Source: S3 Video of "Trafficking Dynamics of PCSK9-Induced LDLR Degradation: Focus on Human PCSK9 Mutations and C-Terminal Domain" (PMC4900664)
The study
The authors fuse fluorescent proteins to PCSK9, a secreted protein that binds LDLR, and to LDLR itself. They use live confocal microscopy to follow both proteins in cultured human cells, comparing normal PCSK9 with natural mutants and truncated forms.

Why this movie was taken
It shows full-length wild-type PCSK9, as the comparison for a version lacking its C-terminal domain. Human hepatoma HepG2 cells were co-transfected with LDLR-EGFP (green) and wild-type PCSK9-mCherry (red), so the cells make both proteins themselves. Layout is a 2 x 2 grid: green channel top left, red channel bottom left, merge bottom right (overlap looks yellow to orange); the top right panel is black in the first and last frames. Imaging started about 16 h after transfection according to the caption (the main text says 18 h), with one image every 5 min for 16 h; the printed clock runs from 0.0 to 16.0 h. Scale bar 10 µm.

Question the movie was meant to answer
When a cell makes both proteins, where is each one found, how far do they overlap, and does the signal of either change over time?

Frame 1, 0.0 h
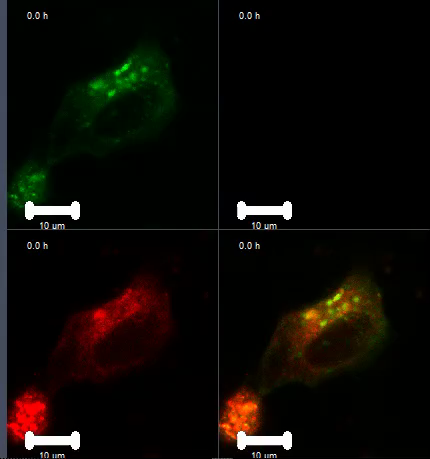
HepG2 cells come from liver, the tissue that clears most LDL from blood. From other work, LDLR is made in the ER, matures in the Golgi, carries LDL in from the surface, releases it in acidic endosomes and recycles. PCSK9 cleaves itself in the ER and is secreted; it binds LDLR, more tightly at endosomal pH, and diverts it to lysosomes for degradation. A cell making both could also pair them inside the secretory pathway. This movie asks whether they share compartments and whether either signal changes over 16 h.

At the start, the larger, spread cell already holds both proteins. LDLR-EGFP is concentrated in puncta and short, elongated structures on one side of the unlabelled nucleus, with only faint signal elsewhere and no sharp surface rim. PCSK9-mCherry is more diffuse through the same cytoplasm, probably ER and Golgi, with a brighter patch that coincides with an LDLR cluster; other LDLR puncta contain relatively little PCSK9, so overlap is partial. The small, rounded neighbour is packed with PCSK9 in coarse clumps alongside weaker LDLR, perhaps from high expression or stress.

Because acid dims EGFP far more than mCherry, LDLR in lysosomes may be under-reported.

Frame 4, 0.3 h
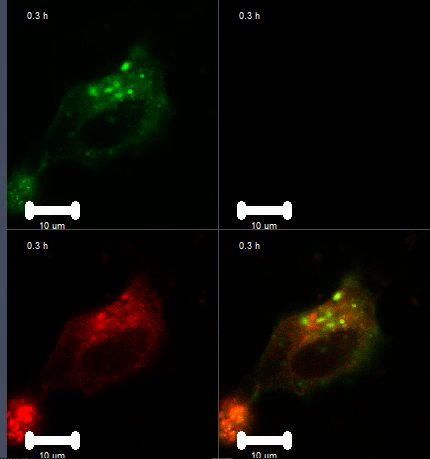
The LDLR-carrying compartments in the spread cell are being remodelled within minutes, while the PCSK9 pool around them keeps much the same layout. The short, elongated LDLR structures beside the nucleus give way to separate puncta, and one bright, compact body now lies close to the cell margin with only a small PCSK9 spot. This fits endosomes moving along microtubules, fusing and dividing, although images 5 min apart cannot follow single vesicles or give their direction of traffic.

The patch where both proteins coincided now looks like a PCSK9-rich spot next to a separate LDLR cluster, so that overlap was probably neighbouring or transiently shared compartments rather than one stable one. PCSK9 also faintly outlines the nucleus, which strengthens the ER reading, since the nuclear envelope is continuous with the ER. LDLR faintly marks the cell edge and the thin process toward the rounded neighbour, perhaps a small surface pool. Neither protein clearly gains or loses overall signal in the spread cell yet.

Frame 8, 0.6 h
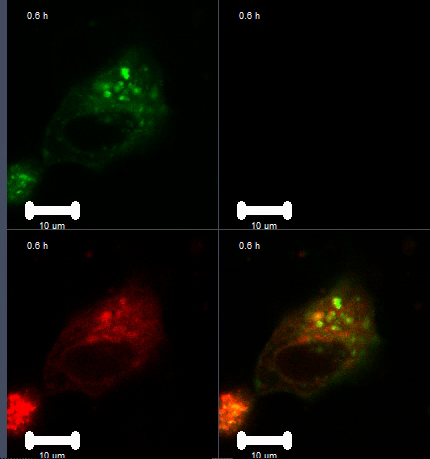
The spread cell's LDLR now sits mostly in a handful of separate, rounded bodies, roughly 1 µm across, between the nucleus and the nearby cell margin. Bodies this size fit late endosomes or lysosomes better than small transport vesicles, though no marker confirms it. They rearrange every few minutes. The bright body near the margin drops out of view around 0.5 h, and a bright doublet occupies that region at 0.6 h; fusion, division or movement through the thin optical section could all explain this.

PCSK9 behaves differently: one PCSK9-rich spot persists beside these bodies and now carries LDLR signal again. This refines the earlier note, since the PCSK9 compartment itself seems lasting while its overlap with LDLR comes and goes. Most LDLR bodies still hold little PCSK9 above the surrounding ER-like haze.

The cell also reshapes, drawing in its far tip as the nucleus shifts toward the rounded neighbour. Neither protein shows a clear overall gain or loss.

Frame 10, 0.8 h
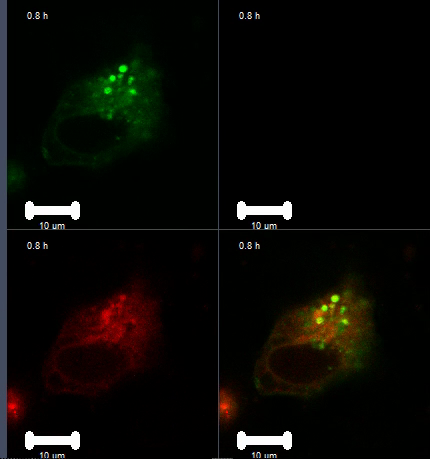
The spread cell's LDLR is gathering into fewer, rounder bodies. The doublet near the margin becomes a single round body by 0.7 h and still is at 0.8 h, which fits fusion, though division or a change in optical section is not excluded. One body looks paler at its centre, as expected if LDLR, a membrane protein, lines a vesicle's rim, but this is near the resolution limit.

The brightest LDLR body coincides with a small PCSK9 spot in all three images, so my remark that overlap comes and goes was too broad: here it lasts at least 10 min. Elsewhere, PCSK9 spreads from its spot into irregular strands between these bodies and the nucleus, probably Golgi or dense ER. A small gap in its haze lies beside another LDLR body, so the two pools remain partly separate.

The rounded neighbour shrinks from view, blurs and dims for both proteins, more likely by moving out of field and focus than by degrading them.

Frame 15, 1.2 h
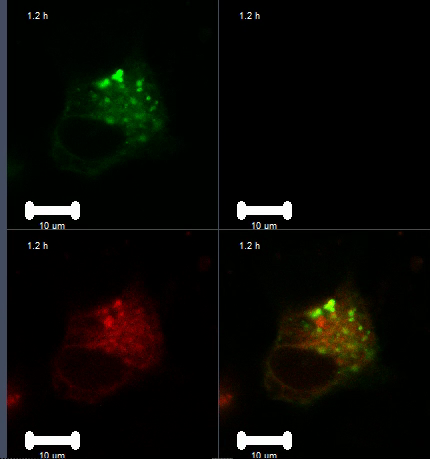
The spread cell's LDLR compartments stop consolidating and spread out. By 1.0 h many small LDLR puncta dot the cytoplasm beside and beyond the nucleus, so the gathering into fewer, rounder bodies that I described did not continue. Fission, newly loaded endosomes or a shifted optical section could each supply these puncta. The larger bodies crowd together by 1.1 h and form a lobed clump near the margin at 1.2 h, which fits docking or clustering of late endosomes, since the lobes argue against complete fusion.

PCSK9 shows both relationships at once: a small PCSK9 spot coincides with this clump, while the brighter, compact PCSK9 spot sits beside LDLR bodies with little LDLR of its own. That spot may be a Golgi region or a storage or degradative compartment; dimming of EGFP by acid could hide LDLR there.

The rounded neighbour remains only a faint, blurred edge, far dimmer than at 0.6 h, which still fits movement out of field and focus but cannot exclude loss of signal. Neither protein shows a sustained overall loss in the spread cell.

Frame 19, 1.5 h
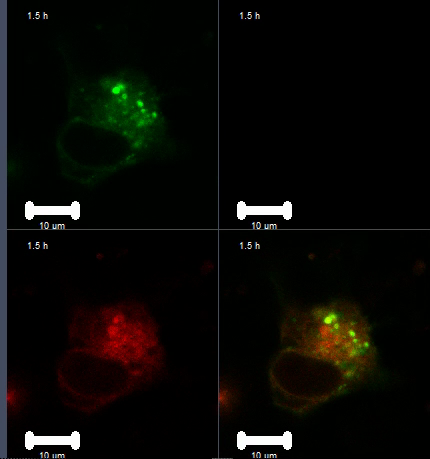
The LDLR clump near the margin comes apart within about 5 min. Its lobes are separate bodies by 1.3 h, which supports reversible docking over fusion. Bright LDLR bodies pair up again beside the PCSK9 patch at 1.4 h and remain close at 1.5 h, though 5-min sampling cannot show whether they are the same ones.

PCSK9 loses its sharp spots around 1.3 h, then fills a broader patch between these bodies and the nucleus. A juxtanuclear patch fits Golgi better than a lysosome, but a shift in section could contribute. LDLR is relatively sparse there, while the LDLR pair again coincides with a smaller PCSK9 spot, so overlap stays partial.

LDLR now outlines the nucleus more clearly, along with PCSK9. Both therefore probably have an ER pool, where newly made receptor and PCSK9 could meet before secretion.

The cell's pointed margin rounds in. Fewer LDLR bodies are bright, but this is within earlier swings and not yet evidence of degradation.

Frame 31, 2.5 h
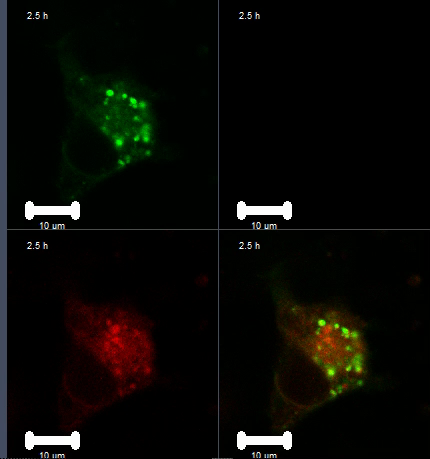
The spread cell's LDLR builds up in more large, rounded bodies that come to surround the PCSK9-rich cytoplasm. Small puncta are common at 1.7-1.8 h. By 2.2-2.3 h bright bodies form an arc along the outer margin, and at 2.5 h others lie close to the nucleus. Endosomes may be growing by fusion or by receiving more receptor, although a shifted optical section could also reveal more of them. The dip in bright bodies at 1.5 h was therefore temporary, not the start of receptor loss.

PCSK9 keeps its juxtanuclear patch with little concentrated LDLR, consistent with a Golgi or ER-rich region. Several LDLR bodies, including one beside the nucleus, coincide with smaller PCSK9 spots, so some bodies probably carry both proteins while the main pools stay apart.

The cell stretches at its ends, and its nucleus looks smaller with a fainter rim for both proteins. Cell reshaping or a new focal level explains that better than loss of the ER pool.

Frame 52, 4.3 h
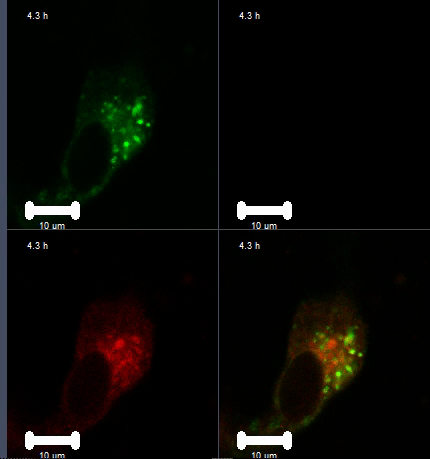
The spread cell keeps a lasting division of labour: PCSK9 stays in its patch beside the nucleus while LDLR compartments rearrange around it. The patch moves with the nucleus as the cell reshapes and persists for nearly 2 h, which strengthens the Golgi or dense-ER reading over a passing endosome.

LDLR bodies crowd into a row near the outer margin at 2.8 h, then spread out, with a few beyond the PCSK9 patch at 3.3-4.0 h. By 4.3 h most are smaller and mixed with fine puncta, so the build-up of large bodies did not continue. Fission, recycling or a changed optical section could explain this. Some marginal bodies coincide with PCSK9 spots, clearly at 4.0 h, consistent with endosomes carrying both proteins.

The nucleus becomes a long oval, both proteins again outlining it faintly, which supports reshaping or focus behind the earlier dim rim. The cell's thin process disappears between 4.0 and 4.3 h, probably by retraction, while LDLR puncta appear in cytoplasm at the opposite, nuclear end. From about 3.5 h the cell's profile in the section shrinks and the totals of both proteins fall with it, but typical cytoplasmic brightness holds, so reshaping explains this better than degradation.

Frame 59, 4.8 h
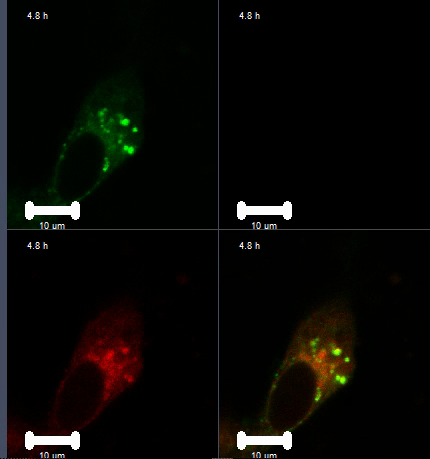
The spread cell's LDLR bodies keep cycling between crowding and scattering, while PCSK9 holds its branched patch beside the nucleus. The bodies line up along the outer margin at 4.4 h, spread toward the tapering tip by 4.5-4.7 h, then appear as fewer, rounder bodies at 4.8 h. Docking or fusion of endosomes could explain this, as could a shift in optical section.

The two brightest marginal bodies at 4.8 h, one a doublet, each coincide with a distinct PCSK9 spot, which strengthens the case that some endosomes carry both proteins. The main PCSK9 patch still has little concentrated LDLR.

Small LDLR puncta now bead the thin cytoplasm around the nucleus, with little matching PCSK9. Part of the LDLR outline I assigned to ER is therefore probably endosomes or nearby plasma membrane, which cannot be separated in so thin a layer.

The cell narrows as its nucleus shifts away from the tip. The total of both proteins in the section keeps falling as the profile narrows, but LDLR bodies and PCSK9 spots stay bright, so this is not yet evidence of receptor loss.

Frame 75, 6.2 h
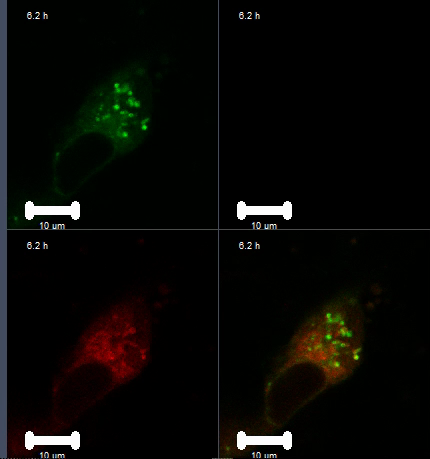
The spread cell redistributes its LDLR bodies through the broad cytoplasm between nucleus and tip, while PCSK9 loses its compact patch. LDLR bodies pair or cluster near the outer margin at 5.3 h, scatter by 5.5-5.9 h, and are mostly smaller by 6.2 h, some short and elongated. Endosome fission or tubulation could produce this, though a shifted optical section could too.

Several bodies carry distinct PCSK9 spots, including a large one near the tip at 5.1 h and others at 5.5-5.8 h, so shared endosomes probably recur. By 6.2 h PCSK9 is a mottled network with dark gaps among the LDLR bodies; this looks more like ER, so the patch I called lasting may be a changeable Golgi or dense-ER region.

Most LDLR puncta around the nucleus disappear, leaving a smooth rim shared with faint PCSK9. This restores support for an LDLR pool in the nuclear envelope and ER, alongside the passing puncta. Neither protein shows a clear sustained loss.

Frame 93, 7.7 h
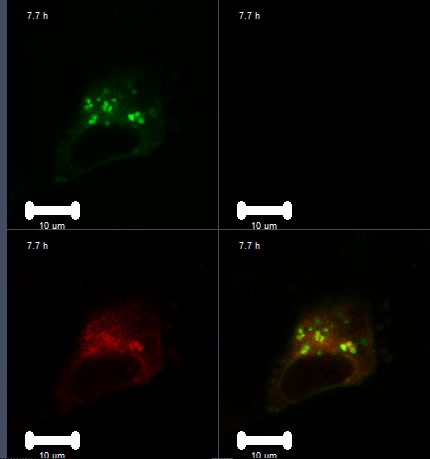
The spread cell draws its LDLR bodies out of the tip and gathers them close to the nucleus. They are still scattered to the tip at 6.9-7.2 h, start grouping by 7.4 h, and by 7.7 h form a few tight clusters, leaving the outer cytoplasm nearly empty of bright bodies. Late endosomes and lysosomes often collect near the nucleus by dynein transport, which probably contributes, but the cell also broadens and its nucleus turns, so reshaping may carry them too. A ring of bodies around a dark gap at 6.4 h has broken up by 6.7 h.

PCSK9 regains a denser patch beside the nucleus, supporting a changeable Golgi or ER-rich region. LDLR clusters now lie within or against it, unlike the earlier separation. The cluster at one side of the nucleus matches distinct PCSK9 spots, consistent with shared endosomes; elsewhere, surrounding PCSK9 haze could exaggerate overlap.

LDLR's nuclear rim fades somewhat, but its bodies stay bright, and neither protein shows clear overall loss.

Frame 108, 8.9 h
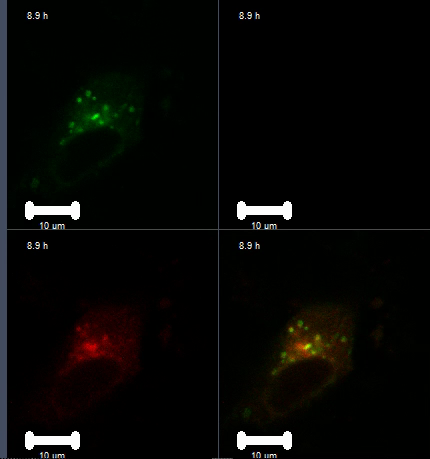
The spread cell breaks up its LDLR clusters and holds fewer bright LDLR bodies, the first decline spanning several images. The clusters regroup beside the nucleus through 8.1 h. From 8.3 to 8.7 h they give way to single, rounded bodies, which are scattered and dimmer by 8.7 h. At 8.9 h more small bodies are visible, but the brightest stand out from their surroundings about half as strongly as at 7.7 h, a larger drop than PCSK9 spots show. Lysosomal degradation driven by PCSK9 could lower LDLR this way, and so could acid dimming EGFP or falling receptor supply. The PCSK9 haze and the nuclear rim of both proteins also fade, so a focus shift or bleaching probably adds to it.

PCSK9 is diffuse at 8.7 h, then condenses into a compact spot beside the nucleus by 8.9 h, again fitting a changeable Golgi region. The brightest LDLR body, short and elongated, lies against its edge, overlapping only partly. A body carrying both proteins appears beside one end of the nucleus at 8.1 h and is gone by 8.3 h, so shared endosomes still look mobile or transient.

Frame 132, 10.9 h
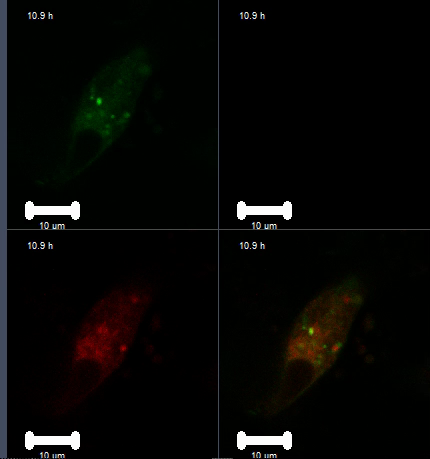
The spread cell only partly regains bright LDLR bodies, then disperses them as it elongates. They crowd beside the nucleus from 9.3 to 9.9 h, many overlapping PCSK9. Even so, the rebound is brief: across this interval the brightest LDLR bodies average little more than half their strength at 2-4 h, whereas PCSK9 spots keep about four fifths of theirs. A lasting loss of LDLR signal from these bodies is therefore emerging, through degradation, acid dimming of EGFP or lower supply. From 10.3 h the bodies spread toward the lengthening tip, probably through microtubule transport combined with reshaping. Few remain bright at 10.9 h, when the nuclear profile has also become smaller, so a different optical section could hide others.

PCSK9's compact spot loosens into a mottled network by 9.6-9.9 h, again fitting changeable Golgi or ER. Separate PCSK9 spots increasingly sit beside LDLR bodies, and at 10.9 h one near the tip has little LDLR. These may be neighbouring endosomes, or lysosomes where acid dims EGFP; vesicle movement between channel scans could also offset truly shared signals. The brightest LDLR body still carries some PCSK9, so overlap remains partial.

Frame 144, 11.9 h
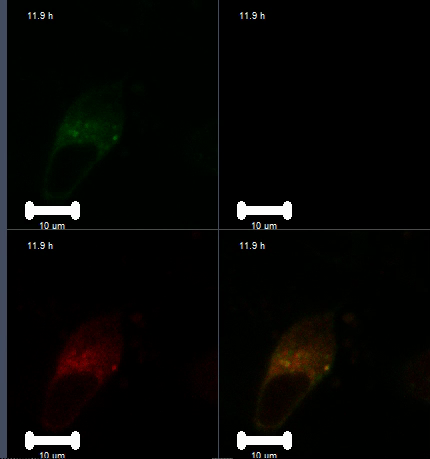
The spread cell pulls its LDLR bodies back toward the nucleus as it withdraws its tip. Bodies extend almost to the tip by 11.4 h, line the outer margin at 11.6 h, then lie closer to the nucleus at 11.8-11.9 h. The tip thins to a fine process by 11.8 h that is nearly gone at 11.9 h, fitting retraction of the cell front, with dynein transport probably helping to carry the bodies inward.

PCSK9 spots sit beside LDLR bodies near the tip at 11.1 h, but from 11.4 h several bodies carry both proteins, including the marginal one at 11.9 h. Shared endosomes therefore still form or come into view, while PCSK9's main pool stays next to the nucleus.

LDLR in bodies reaches its lowest level so far. A few brighter bodies at 11.1-11.6 h do not restore it, and the brightest average about a third of their strength at 2-4 h. PCSK9 spots dim too, to about two thirds, and the cell's profile is at its smallest, so a changed optical section contributes. It does not easily explain why LDLR bodies lose more, which fits degradation, acid dimming of EGFP or reduced supply.

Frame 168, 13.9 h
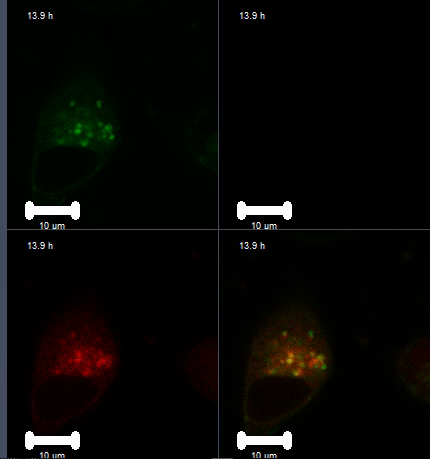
The spread cell moves more of its PCSK9 into discrete bodies, many of them shared with LDLR, so the two proteins now overlap more widely than in most earlier intervals. LDLR bodies are still few and dim at 12.3 h, when PCSK9 forms a compact, LDLR-poor spot beside the nucleus. That spot is gone by 12.6 h, and from 12.9 to 13.6 h many bright bodies carry both. These are probably late endosomes holding PCSK9 taken up with LDLR, although the two could also have been paired inside the secretory pathway, since in other work PCSK9 also acts on LDLR by an intracellular route (PMC7890205). LDLR-rich and PCSK9-rich bodies still sit side by side near the margin, so sharing remains incomplete.

The two proteins recover unequally. PCSK9 spots return to about the strength they had in the first hours, but LDLR bodies reach less than half of their strength at 2-4 h, near 13 h, before slipping back. The cell and nucleus broaden as the tip rounds in, so a new optical section probably reveals some of these bodies; the LDLR shortfall beside recovered PCSK9 points to receptor loss, acid dimming or lower supply.

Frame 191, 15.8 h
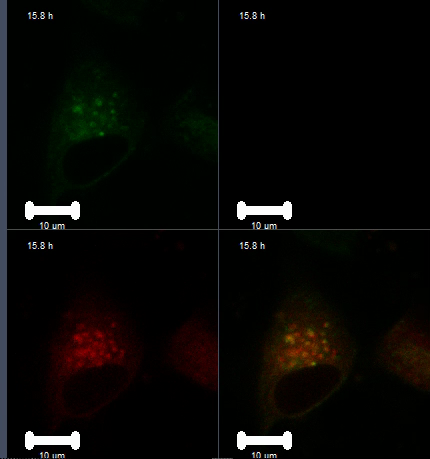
The spread cell keeps much of its concentrated PCSK9 in discrete, rounded bodies beside the nucleus, many shared with LDLR. Sharing has now recurred across images for nearly 3 h, much as it did from about 7.2 to 10 h. The bodies still regroup: they line the nuclear side at 14.6-14.8 h, form coarse clumps at 15.2 h, loosen by 15.5 h and make a compact group of round bodies at 15.8 h. This fits late endosomes and lysosomes gathering near the nucleus, with PCSK9 probably bound to LDLR in some.

Sharing remains uneven. Several bodies are PCSK9-rich with weak LDLR, while one LDLR spot against the nucleus holds little PCSK9. Lysosomes can cut mCherry from its fusion partner while it stays fluorescent (PMC3931630), so PCSK9-rich bodies could hold degraded or quenched LDLR, and their signal need not mean intact PCSK9.

LDLR keeps fading from these bodies. By the last hour the brightest have about a quarter of their strength at 2-4 h, while PCSK9 spots keep most of theirs in the same focal plane. The loss now looks lasting and selective, as expected if PCSK9 sends LDLR to lysosomes, although acid quenching of EGFP or falling synthesis could contribute. A second cell entering beside it, with diffuse PCSK9 and weak LDLR, grows brighter, so detection is not failing as a whole.

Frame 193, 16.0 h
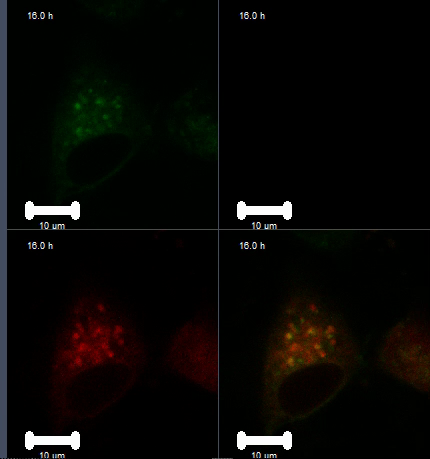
The spread cell ends with its shared bodies still grouped beside the nucleus, and only their arrangement changes over the last 10 min. Several rounded bodies carry both proteins in all three images, extending the sharing seen since about 13 h. The LDLR spot against the nucleus is gone by 15.9 h, while PCSK9-rich bodies with little LDLR lie at the group's outer edge, one of them toward the tip at 16.0 h. They could be lysosomes with quenched or degraded LDLR-EGFP, or separate PCSK9 carriers.

Across the movie, LDLR fades from its bodies to about a quarter of their strength at 2-4 h, with partial rebounds near 10 and 13 h. PCSK9 spots end nearly as bright as they began, while the diffuse pools of both proteins fall alike, by about a third. Bleaching or focus could explain the shared dimming but not easily the extra loss from LDLR bodies; lysosomal degradation, acid quenching or reduced receptor supply could. PCSK9 spots stand out more at the end mainly because the haze around them has dimmed, so they do not prove accumulation. Overlap becomes wider but never complete.

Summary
HepG2 cells make LDLR in the ER and, in other work, recycle it through endosomes; secreted PCSK9 binds it and diverts it to lysosomes. This cell makes both, so they could meet inside the secretory pathway or after uptake. At 0.0 h LDLR is concentrated in puncta beside the nucleus, with no sharp surface rim, while PCSK9 is mostly diffuse, probably in ER and Golgi, with a few spots. LDLR bodies then repeatedly cluster and scatter, with a lobed clump at 1.2 h that separates by 1.3 h. They are brightest at 2-4 h, gather near the nucleus around 7.7 h, spread as the cell elongates (10.3-11.4 h), and draw back as the tip retracts (11.8-11.9 h). From about 8 h they fade, with partial rebounds near 10 and 13 h, to about a quarter of their 2-4 h strength. PCSK9's patch loosens and re-forms, and its spots persist. From about 12.9 h many bodies carry both proteins, still grouped beside the nucleus at 16.0 h. These are probably late endosomes or lysosomes, though no marker identifies them.

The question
LDLR lies mainly in mobile puncta and rounded bodies, PCSK9 in a diffuse, changeable patch plus spots, and both faintly outline the nucleus. Overlap is partial throughout: a PCSK9-rich spot lies beside LDLR bodies at 1.2 h and two marginal LDLR bodies carry PCSK9 at 4.8 h. It widens at about 7.2-10 h and again from 12.9 h. Over time LDLR falls more than PCSK9: the cell's LDLR signal in the section ends below half its early level, PCSK9's at about three fifths. The diffuse pools dim alike, by about a third, so bleaching, focus or falling expression may act on both, but the larger loss from LDLR bodies beside persistent PCSK9 fits delivery of LDLR to lysosomes. In the companion movie with PCSK9 lacking its C-terminal domain, LDLR instead brightens over the first half, stays brighter than at the start, and marks the cell surface. That supports a role for full-length PCSK9 in the loss. Each movie shows few cells in one section, and acid quenching or lower synthesis could mimic degradation.

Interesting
1. LDLR fades selectively from its bodies after about 8 h while PCSK9 spots stay. PCSK9 may be driving receptor breakdown in lysosomes, or acid may be quenching EGFP there. I am fairly sure of the fading in this cell, unsure of its cause. Test with LAMP1, a cycloheximide chase, z-stacks, and a PCSK9 that cannot bind LDLR.

2. Some PCSK9-rich bodies hold little LDLR, including ones at 10.9 and 16.0 h. LDLR there may be degraded or its EGFP quenched, these may be separate PCSK9 carriers, or they may hold mCherry cut free in lysosomes (PMC3931630). Confidence in the cause is low. Test with bafilomycin, protease inhibitors, LDLR carrying an acid-resistant tag, and an antibody that blocks uptake of secreted PCSK9.

3. LDLR bodies spread as the cell elongates and return as its tip retracts. Cell shape and motor transport may together set where receptors are processed. The association is moderately clear, but seen in one cell. Test with faster volumetric imaging, labelled microtubules, and dynein inhibition or nocodazole.

